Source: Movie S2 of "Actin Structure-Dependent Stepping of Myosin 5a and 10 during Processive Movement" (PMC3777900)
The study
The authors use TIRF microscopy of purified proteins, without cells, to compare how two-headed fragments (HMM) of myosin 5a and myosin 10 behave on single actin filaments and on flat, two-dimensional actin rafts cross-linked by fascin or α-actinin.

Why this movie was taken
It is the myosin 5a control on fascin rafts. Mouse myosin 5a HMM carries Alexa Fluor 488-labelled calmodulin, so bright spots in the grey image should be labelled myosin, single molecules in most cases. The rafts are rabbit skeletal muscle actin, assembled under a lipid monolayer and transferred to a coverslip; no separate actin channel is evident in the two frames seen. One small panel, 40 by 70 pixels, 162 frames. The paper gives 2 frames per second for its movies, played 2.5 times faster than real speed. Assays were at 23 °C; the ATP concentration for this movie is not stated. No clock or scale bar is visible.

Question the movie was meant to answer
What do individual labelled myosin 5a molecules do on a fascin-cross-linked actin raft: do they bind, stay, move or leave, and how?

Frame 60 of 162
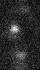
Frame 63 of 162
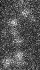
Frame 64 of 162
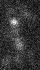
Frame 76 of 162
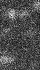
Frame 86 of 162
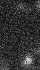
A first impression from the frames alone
Walking directions follow position, as if motors circulate one way around the raft. The frames show forward runs mainly on the first walker's side (frames 1-24, 49-64, 139-148). Near the front, motors head toward the opposite side and rearward (60-65, 86-98). On the opposite side they go rearward (74-83, 98-112, 129-143). The sideways runs in the rear band that can be followed on the sheets all go back toward the first walker's side (70-76, 79-83, 115-120, 152-162). Together these headings form one loop. The notes read opposing runs as mixed polarity. Inference: part of the raft could instead be a curved, swirled or folded sheet of uniform polarity, whose two limbs look antiparallel in a small window. That would reconcile the movie with fascin's preference for like polarity. The oblique walker of frames 120-148 starts on the opposite side and crosses the loop, so the pattern is incomplete and at least some filaments must cross or overlap.

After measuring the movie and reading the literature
Opposite motor traffic on two actin raft limbs
On one small fascin-linked actin raft, motors on the left limb went up in 11 of 11 linked runs and those on the right limb went down in 5 of 6, so filament direction seems sorted by place, but no closed loop was shown.

Myosin 5a walks toward the barbed end of actin, so its path reports filament direction (established knowledge). The first reader saw motors circulating one way round a raft and suggested a curved sheet of uniform polarity.

What failed comes first. The loop is not established. Treating tracks as independent, 22 of 27 run clockwise (p=0.0015). Motors share lanes, however; giving each lane a random polarity leaves p about 0.04. Two antiparallel domains also predict held-out headings better than rotation, 0.62 against 0.54. The claim that all rear runs return to the first side is false: motors go rightward in frames 35-38 and 43-49 and down-left in 17-24. Front traffic is thin, and one oblique walker crosses between limbs. No polarity marking, registered actin channel or second testable fascin raft is available.

What holds is narrower. Linked tracks are real, 34 against 3 in shuffled frames. On the left limb 11 of 11 linked runs go up; on the right 5 of 6 go down, with agreement in three other tracker settings. The dividing line was drawn after seeing the data, the down-left walker escaped linking, and the right limb is nearly silent in the first third. Correlation without linking gives the same limb headings and mainly left or up-left flow at the base.

The paper supplies the actin picture. Nine of nine events read from the Fig. S5A kymograph fall at matching times in the movie's middle lane, so it is very probably the same raft. It shows two long limbs separated by a dark gap and joined at the base. The authors' line covers one left-limb lane with one heading. Fig. 7A draws fascin filaments all pointing one way; Fig. 5 shows short runs, not a map.

The best account is two mostly unipolar limbs, mutually antiparallel, merging and crossing at the base. This suits published fascin bundles, which are unipolar while neighbours may point elsewhere (PMC3388086). Side-by-side bundles (about 60%) are likelier than one bent sheet (about 25%). The one candidate U-turn is not secure, because two spots are present at frame 150 and another walker leaves at the edge.

Movie S3 has opposite headings in separate parts of an alpha-actinin raft, without a loop; three others were too dim. What is new is a modest case: one raft whose second limb carries opposite traffic that the paper does not plot. The cause is untested.

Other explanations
1. Closed loop or full swirl, about 7%. For: 22 of 27 clockwise. Against: p about 0.04 by lane, two-domain model predicts better, thin front traffic, actin limbs separate at the front.
2. Randomly mixed polarity within each limb, about 5%. For: oblique and down-left walkers show some filaments do cross. Against: 11/0 and 1/5, one slope direction in the authors' kymograph.
3. Motor reversal or motor handedness, about 2%. Different motors reuse lanes; the side steps in Fig. 5 are about 20 nm, too small to set limb direction (inference).
4. Drift, flow or tracking artefact, about 1%. Opposite headings occur together and shuffled frames give 3 tracks instead of 34.

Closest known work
PMC3777900 (opened): nearest; same movie and probably same raft. Fig. S5A gives one lane with one heading and Fig. 7A draws unipolar fascin rafts. Left as new: the opposite heading on the second limb and the base traffic, in one raft.
PMC3388086 (opened in passages): fascin bundles are unipolar and individual bundles randomly oriented. Same principle; no single-motor map.
PMC4377546 (opened in passages): motor-scaffold trajectories related to local actin polarity in keratocyte networks; different network and motors.
PMC5025751 (opened in passages): myosin X on fascin bundles; no limb-sorted headings in the passages read.
PMC7680900 (search listing only): fascin bundles forming networks or single bundles in vesicles; not opened.

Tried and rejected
Closed loop: single-track shuffle p=0.0015 weakened to about 0.04 by lane, and rotation lost to two antiparallel domains in held-out prediction. Single-motor U-turn in 144-162: examined frame by frame, unproven. First-pass border detections (x=0, 39, y=69) made false tracks and were excluded from statistics. A bright border column in Movie S4 made false tracks and was cropped. The rear-band count in a check sorts by vertical sign and was dropped as a left/right test.

